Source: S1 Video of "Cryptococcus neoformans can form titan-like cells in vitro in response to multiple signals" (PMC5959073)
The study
The authors grow C. neoformans, an encapsulated pathogenic yeast, in different culture media and conditions and ask how these affect the size of the cells. Their two main media are Sabouraud, a regular rich medium, and TCM, which is diluted Sabouraud at neutral pH with serum and a low dose of sodium azide.

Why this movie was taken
It is the Sabouraud recording, for comparison with similar movies of cells in TCM. Live cells sit in a well of a 96-well plate at 37°C, by the text in 5% CO2, under a microscope with a 20x objective. The strain is not stated for this movie; most experiments use wild-type H99. It is a single greyscale transmitted-light view with no fluorescent marker. One picture was taken every 3 min and played at 12 frames per second, so 1 s of video is 36 min. The printed clock runs from 0 to about 930 min. The caption calls this clock time in TCM, although its title says Sabouraud. Scale bar 10 µm.

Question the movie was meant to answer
How do the cells behave over time in Sabouraud medium, in number, size and appearance?

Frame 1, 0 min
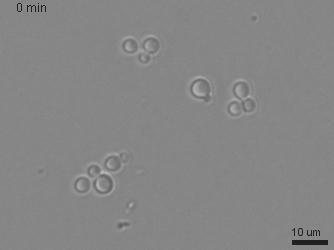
Cryptococcus neoformans is a round, encapsulated yeast that multiplies by budding. A mother cell directs new wall and membrane to one small site, fills the bud with cytoplasm, passes a nucleus into it, then seals the neck by septation so the daughter can separate. Growth and division are normally coupled, so cell size stays within a narrow range. Outside the wall lies a polysaccharide capsule, which is mostly water and nearly invisible in transmitted light without a counterstain such as India ink; the outlines here are therefore essentially cell bodies. In host-like conditions this yeast can instead enlarge greatly, in other work by replicating DNA without dividing. This recording asks what it does in rich Sabouraud medium at 37°C, where nutrients should favour proliferation.

At the start, the population is sparse and apparently already cycling. About a dozen cell bodies, roughly 3–5.5 µm across, lie alone or in groups of three to five. One of the largest cells carries a tiny projection, probably an emerging bud, and smaller bodies touch larger ones, as large buds or recent daughters would. A single frame cannot separate attached buds from settled neighbours. The smooth, clearly bounded cells look intact, and none is a giant.

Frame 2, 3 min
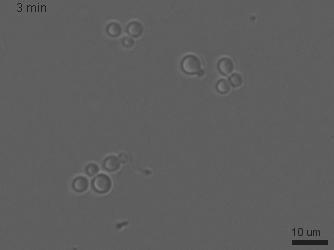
The yeasts have not measurably grown or divided in these 3 min, as expected when a budding cycle takes far longer; the same dozen bodies remain at about the same sizes. *Cryptococcus* yeasts are non-motile, so the movement here is passive. The upper cells are carried roughly 6–8 µm while the lower cluster shifts less than 1 µm, which points to local fluid flow past loosely settled cells rather than a moving stage.

The drift tests which bodies are joined. The tiny projection travels and turns with its large cell, strengthening the case for an attached young bud, though an adherent particle is not excluded. Both groups of three move largely as units, with the right-hand one turning slightly, so their members are probably linked by unseparated necks or capsule contact. In the upper group, two bodies keep a clear gap of about 1.4 µm, compatible with unseen capsule between them or with both holding the smaller cell.

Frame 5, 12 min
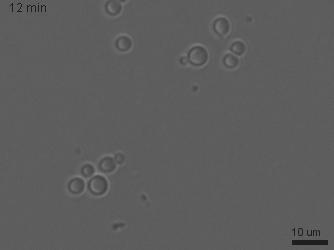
The budding cell is filling its bud while it rolls through about 120°: the projection becomes a small rounded body with its own rim and paler interior, widening from roughly 1.5 to just over 2 µm. Its centre also moves out from the mother's, from about 3.5 to 4.2 µm, so the mother is probably sending wall, membrane and cytoplasm into a true bud; a stuck particle would not enlarge. The turn changes the viewing angle, so the exact rate is uncertain.

Both groups of three split into a pair and a single cell, correcting my suggestion that each was linked as a unit. In each, the single cell was probably a released daughter or a neighbour held weakly by capsule contact, and flow pulled it away. The surviving pairs may still share necks. The single cell on the right tapers toward its former partners, possibly a nascent bud or the remains of a former attachment. Separation here adds no new cells, and the other bodies are not measurably larger. The five-body cluster stays together.

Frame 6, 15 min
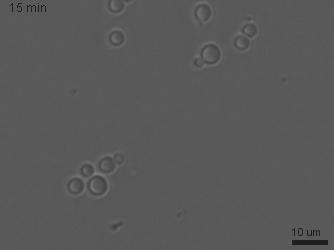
The two likely budding yeasts are still polarising growth to a single site, but 3 min is too short to measure enlargement. The large mother drifts about 3.5 µm and turns slightly, and its small bud stays with it at nearly the same centre-to-centre distance. That strengthens the case for a physical connection, probably an open neck still receiving cytoplasm and new wall material. The bud's rim looks less even than before, which a small change in tilt or focus could explain.

The single cell that tapered at 12 min now carries a fine point at the same end after drifting about 6 µm. This favours a nascent bud, though a remnant of its former attachment remains possible.

The upper-right pair also moves about 6 µm with its spacing and orientation kept, as joined cells would. These neighbours move in different directions while the five-cell cluster stays almost still, so drift is local and the cluster probably rests against the well floor. No new cell body appears.

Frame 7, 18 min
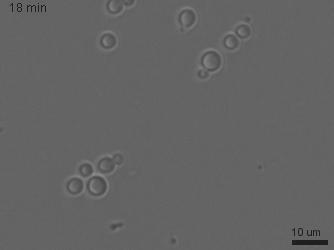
The yeasts are still in the same stage of budding. These 3 min alone add little that can be measured and no new cell, but the large mother's bud, about 1.5 µm at the start, is now nearly 3 µm across, so growth into the bud is already clear over 18 min. The mother drifts about 2 µm and turns roughly 20°, carrying its bud at an almost unchanged distance, which again favours a true neck over chance contact. The bud's rim is now complete and round, so its uneven outline at 15 min was probably tilt or focus rather than a change in the wall.

The tapered single cell travels about 5 µm with its fine point still attached, making a loose particle unlikely. A young bud and a remnant of separation both remain possible.

The upper-right pair turns about 15° and stays together, though its apparent spacing widens by about 0.5 µm, which tilt or a flexible junction could produce. A speck turns with it, held clear of the nearest cell wall, possibly by unseen capsule. The five-cell cluster remains settled.

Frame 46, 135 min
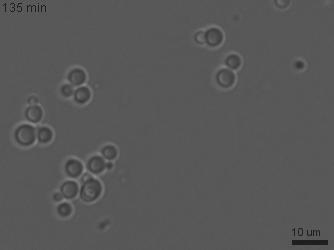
The yeasts are now proliferating by repeated budding, with growth and division coupled. In the settled cluster, where cells can be followed, five bodies become nine, counting buds. The mother at its lower left shows a bud from about 45 min and fills that daughter to about 4 µm. By 135 min the daughter sits slightly apart and a second bud, visible from about 123 min, has emerged close to the first site, so this mother rebuds after roughly 75–80 min. In other work mothers in Sabouraud made a daughter every 1.3 ± 0.3 h, always from the same region of the wall (PMC7957021), so reuse of one polarity site is likely here. The upper-right mother also rebuds near its old neck at about 123 min, but more slowly: its earlier daughter was already a 3 µm bud at the start and is now about 4 µm.

The small unbudded cell enlarges from roughly 3 to 5 µm, probably growing toward budding size. The largest cell budded into the cleft; its later inner outline could be an overlapping bud or a vacuole.

Among drifting cells, the early budding mother carries a daughter of nearly 4 µm by 36 min, confirming a true bud. Cells drift in and out, so whole-field counts are unreliable, but no giant cell appears.

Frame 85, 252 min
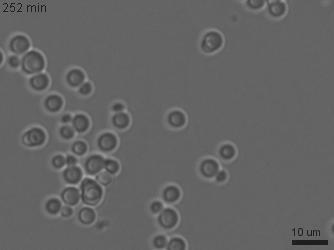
The mothers keep rebudding while their daughters spend longer growing, so the settled cluster expands from nine bodies to at least twelve. The formerly unbudded upper-left cell, about 5 µm across, buds at about 147 min, supporting my idea that it was growing to budding size. By 234 min a second bud appears beside that daughter, a cycle of nearly 90 min. The lower-left mother's third bud shows from about 230 min, some 105 min after its second, at first overlapped by the second daughter, which then shifts away.

The two oldest daughters have enlarged to about 4.7 and 5.3 µm but show no clear bud, although one emerged around 45 min. Daughters born small probably pass a longer G1 before committing to division, as in other budding yeasts.

The largest cell's paler, defocused daughter shifts out of the cleft and new outlines appear over the mother. These now favour overlapping buds at another depth over a vacuole. A drifting mother at upper right shows why: an outline appears over its edge from about 174 min, its first daughter comes away at about 180 min, and the outline then protrudes as the next bud. That daughter separates in turn at about 237 min, and by 246 min the mother is teardrop-shaped, probably with another bud. This is the fastest cycle so far, about 57 min between releases. None is a giant.

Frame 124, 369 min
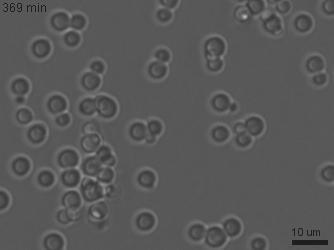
The yeasts are still proliferating at near-constant cell size, and daughters are now joining the mothers as producers. The large cell at the top of the settled cluster, the upper-right mother's first daughter, has no bud at 252 min, carries a tiny one by 285–291 min and a rounded, defocused one by 369 min. Already a 3 µm bud at the start, it took nearly 5 h to bud itself, against roughly 1–2.5 h between buds for the mothers. It first buds at about 5.2 µm, close to the size at which the formerly unbudded upper-left cell did. This supports a longer G1 in small daughters, which must probably reach budding size first, although it was already near 5 µm by 216 min.

The former upper-left cell's second bud becomes about as large as its mother, while their older sister is carried away.

The drifting upper-right mother, which has released its last daughter, shows its next bud clearly from 264 min; it later reaches about 4 µm. The largest cell's inner outlines clear by 330 min as a pale body emerges beside it, again favouring overlapping buds over a vacuole.

Many drifting cells carry buds, and none is a giant; drift still makes total counts approximate.

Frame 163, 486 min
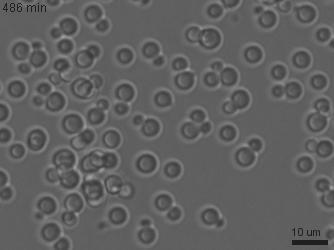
The yeasts are proliferating without synchrony, as both mothers and recent daughters keep budding. Visible bodies, counting buds, rise from about 60 to 100 in 117 min. Budding clearly contributes, but drift makes this an unreliable doubling time.

A settled mother just left of the main cluster shows one division. An inner outline sharpens by 408 min, a bud of about 3 µm protrudes by 426 min, and the daughter sits clear of its mother by 468 min, at about 4 µm. A new inner outline then appears in the mother. This sequence again favours overlapping buds over a vacuole, and the latest outline may be the next bud. The gap implies septation and neck release, though the septum itself is unresolved.

Above the cluster, a smaller cell buds between 426 and 447 min and fills that bud to about 3 µm by 486 min, probably with material supplied by the mother. The largest bodies remain near 6 µm, so division still keeps pace with growth, and crowding has not visibly stopped budding.

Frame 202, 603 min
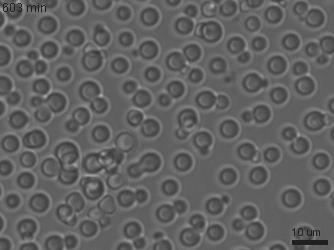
The yeasts are still coupling growth to division, and visible bodies, counting buds, rise from about 100 to roughly 150. Drifting cells still contribute, but budding can be followed directly.

The large cell just right of the main cluster is round until about 525 min, becomes teardrop-shaped by 546 min, and carries a rounded daughter of about 4 µm by 603 min. Its outline lengthens from about 6.5 to 10 µm between 525 and 588 min and then nearly stops. Growth confined to one pole would do this, with vesicles delivering wall and membrane to the bud while the mother stays near 6 µm. The taper extends as one continuous contour, without the inner outline that overlapping buds show elsewhere, and the waist is still about 3.4 µm wide. This bud has therefore probably grown on an unusually wide neck. In other work about 3% of wild-type buds at 37°C are misshapen or wide-necked (PMC3738472).

In the settled triad above the cluster, the lower daughter grows from about 2.5 to 4.5 µm. A new bud appears beside it between 546 and 564 min, from the mother or the touching upper daughter.

Several pale, defocused bodies around the cluster suggest that proliferation is pushing cells into another layer. The largest cells remain near 6 µm, and crowding has not visibly stopped budding.

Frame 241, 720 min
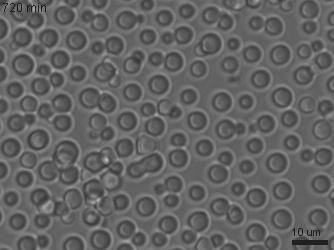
The yeasts are still adding cells by budding at near-constant size, and the remaining open space is filling in. Drift contributes, so my estimate of about 150 to perhaps 175 bodies is not a growth rate.

Above the cluster, one mother completes a cycle. Her bud, already about 3.5 µm at 603 min, enlarges only slightly and moves out from her, and by 702 min a tiny second bud appears near the same site. This again fits reuse of a polarity region. Farther left, a probably single cell shows a point by about 630 min that becomes a small bud, swinging round as the cell rolls.

The mother right of the cluster makes no visible progress toward separation. Her dumbbell lengthens only from about 10.4 to 10.7 µm, while the waist broadens from about 3.4 to 3.9 µm instead of pinching. That fits a wide neck across which growth has slowed and cytokinesis has not finished, though a hidden septum cannot be excluded.

Most large single cells remain near 6 µm. The roughly 7 µm outline in the cluster probably includes overlapping cells.

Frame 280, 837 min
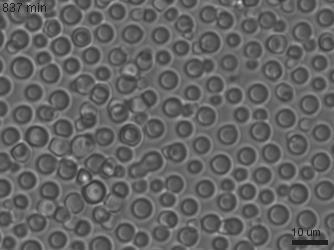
The yeasts are still budding, but with less open floor to spread across they increasingly stack. Visible bodies rise from perhaps 175 to about 200, a slower gain than before, though drift and overlap blur the count. More pale or double-outlined bodies appear above the original cluster, as expected if daughters are pushed or settle into another layer.

In a touching pair there, the right-hand cell shows an inner outline by about 745 min that sharpens by 780 min, possibly an overlapping bud, while its larger partner shows a small projection at the far pole by 837 min, probably a new bud. Just below, the second bud noted at 702 min grows to roughly 2.5 µm by about 770 min, before its group shifts and its members overlap.

The cluster's roughly 7 µm outline resolves into offset bodies, supporting overlap over a giant cell. The dumbbell stays just under 11 µm long and joined almost 5 h after its daughter appeared, far longer than a normal cycle here. Impaired cytokinesis or separation is now more plausible, but unproven. Most single cells remain near or below 6 µm, so crowding has not uncoupled growth from division.

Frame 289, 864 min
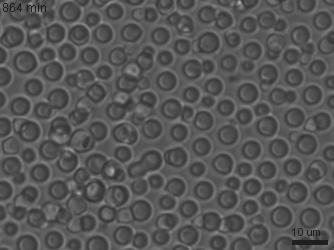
The yeasts are still proliferating at the same size, but what changes most in these 27 min is how the crowded cells are arranged in depth, because that takes minutes while a bud takes much longer to fill. Near the right edge, a cell with a shaded interior shows a daughter of about 3 µm at its side by about 852 min, too fast for growth, so rotation or a shift probably exposed it. Left of the original cluster, a pale body similarly slides out from a large cell between about 846 and 855 min, while two neighbours just beside it move into overlap.

The best candidate for real growth is the large pale cell in the cluster, where a faint inner shadow sharpens into a dark oval of 1.5–2 µm, probably an overlapping bud, though a vacuole or a refocused body is possible.

Most cells in the single layer keep clear gaps, probably held apart by unseen capsule. The dumbbell remains joined just under 11 µm long with a waist of about 4 µm, more than 5 h after its daughter appeared, which favours unfinished cytokinesis across a wide neck, with delayed separation still possible. No giant cell appears.

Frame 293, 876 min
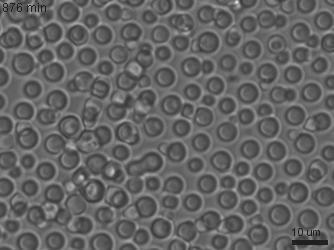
The yeasts are still packed and stacking, and most of what changes in these 12 min is cells rolling or shifting in depth, because a bud needs far longer to fill. In the original cluster, the large pale cell's dark oval is gone by 867 min and gives way to a changing mottled interior. That corrects my suggestion of real bud growth: a body shifting in depth or vacuoles now fit better. Just beside it, two overlapping bodies line up by 870 min into one outline of about 6 µm with a ring inside, probably one cell or bud above the other rather than fusion or enlargement.

Right of the dumbbell, a cell with a shaded flank now shows a pale body of about 2–2.5 µm there. It is probably an existing bud exposed by rotation.

The dumbbell turns slightly but moves as one unit with its waist intact, strengthening the case for a physical connection. Single cells remain near or below 6 µm.

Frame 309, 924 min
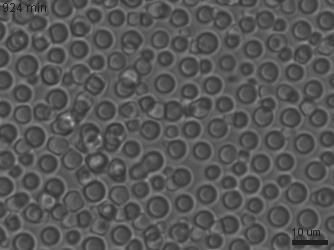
Proliferation has filled this patch of floor, and over these 48 min crowded yeasts mainly change layers rather than visibly growing. In the original cluster the ring inside one large cell is lost by 882 min, in the same few minutes as small bodies beside it shift. Then, between 897 and 909 min, several upper bodies move together: bright bodies leave that cell's edge, its interior becomes uniform, and a pale neighbour just above gains a bright centre. This favours stacked cells over vacuoles as the source of the ring and mottling. Above, a stack spreads into a row by 885 min, too fast for growth. Passive pushing or settling probably drives these moves.

The dumbbell stays together with an unbroken outline and a waist of about 4 µm. A faint arc comes and goes inside the mother's lobe as tilt or focus changes; it is not a lasting line across the neck and is too weak to call a septum. A wide neck with unfinished cytokinesis still fits best, though a hidden septum is possible.

From about a dozen bodies to over 200, drift included, most single cells remain near or below 6 µm. In Sabouraud, these yeasts put their growth mainly into new cells, with no giants seen.

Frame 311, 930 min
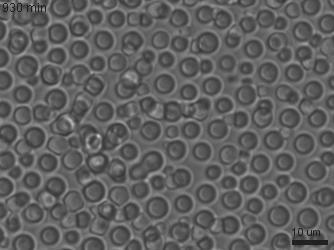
The yeasts add no demonstrable growth in these 6 min; cells in the packed layer keep shifting and tilting over one another. In the original cluster, a body of about 3 µm comes into view by 927 min beside the stack, while the bright-ringed body moves slightly and sharpens. A new bud could not fill that fast, so it was probably an existing small cell or bud uncovered by its neighbours. Near the upper left, a pale body slides out from a smaller cell over both intervals, and near the upper right one compact outline resolves into a cell with a pale partner. Elsewhere a touching pair moves further into overlap, so crowding rearranges the stacks both ways. Whether these partners are joined mother and bud is unclear.

The dumbbell is unchanged, still joined by its broad waist, so unfinished cytokinesis remains likely but a hidden septum cannot be ruled out. The movie ends with most single cells near or below 6 µm and no giant: in Sabouraud, growth has gone mainly into cell number.

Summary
*Cryptococcus neoformans* multiplies by directing wall and membrane growth into a bud, which then separates as a daughter. Here that cycle kept growth coupled to division for about 15 h. At 0 min there were about a dozen bodies, mostly 3–5.5 µm across, some already budding; within 18 min one bud grew from about 1.5 to nearly 3 µm while flow moved the cells. By 135 min the settled cluster had gone from five bodies to nine, counting buds. Followed mothers rebudded after anything from about 1 h to more than 2 h, often near the previous site, whereas one daughter took nearly 5 h to bud. Budding was unsynchronised, and visible bodies reached about 100 at 486 min, 150 at 603 min and 200 by 837 min; drift and overlap make these counts approximate, but the rise slowed after about 600 min as the floor filled and cells stacked. In the last 90 min most visible change was passive rearrangement, so continued budding then is hard to prove. Most single cells stayed near or below 6 µm.

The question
In this movie, yeasts multiply by budding, remain small and round, and crowd into a packed, partly layered population. The movie answers clearly for proliferation and the absence of giant cells: compare 0, 486, 837 and 930 min. The largest bodies rise only from about 5.5 to 6 µm, and the wider outlines are best explained by overlap. It answers partly for rate, because cells drift in and out and later hide one another, and for appearance, because capsule, nuclei and septa are not resolved. The contrast needs the companion TCM movie, where one followed cell swells from about 5 to 13 µm between 537 and 1077 min and first buds only at about 1017 min. The caption's mention of TCM leaves the medium here resting on the title.

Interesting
1. Mothers rebud in about 1 h to a little over 2 h, in line with 1.3 ± 0.3 h reported in Sabouraud (PMC7957021), but a followed daughter waited nearly 5 h and a second showed no clear bud for over 4 h. Small daughters may need to reach a threshold size before budding; two cells made their first bud at about 5.2 µm. Confidence is moderate, as few lineages were followed. Track many lineages in a microfluidic trap, with nuclear and bud-neck markers, and relate birth size to time of first budding.

2. Many packed cell bodies keep clear gaps of around 1 µm or more, even at 930 min. Unseen capsule may hold them apart and limit packing, although capsules are small in Sabouraud compared with minimal medium (PMC6222054). Confidence is low to moderate; flow or weak repulsion could contribute. Compare an acapsular mutant such as *cap59*, and measure capsule with India ink or a labelled anti-capsule antibody.

3. One mother and daughter stayed joined as a dumbbell from about 546 to 930 min, over 6 h, while others separated. The bud grew out as one continuous taper until about 600 min, and the waist stayed 3.4–4 µm wide instead of pinching. Septin organisation or cytokinesis may have failed; misshapen or wide-necked buds are a few per cent of wild-type buds at 37°C (PMC3738472). Confidence is moderate for a wide neck, low for the cause. Image septin, chitin and nuclei in three dimensions, and count dumbbells at 30°C and 37°C.

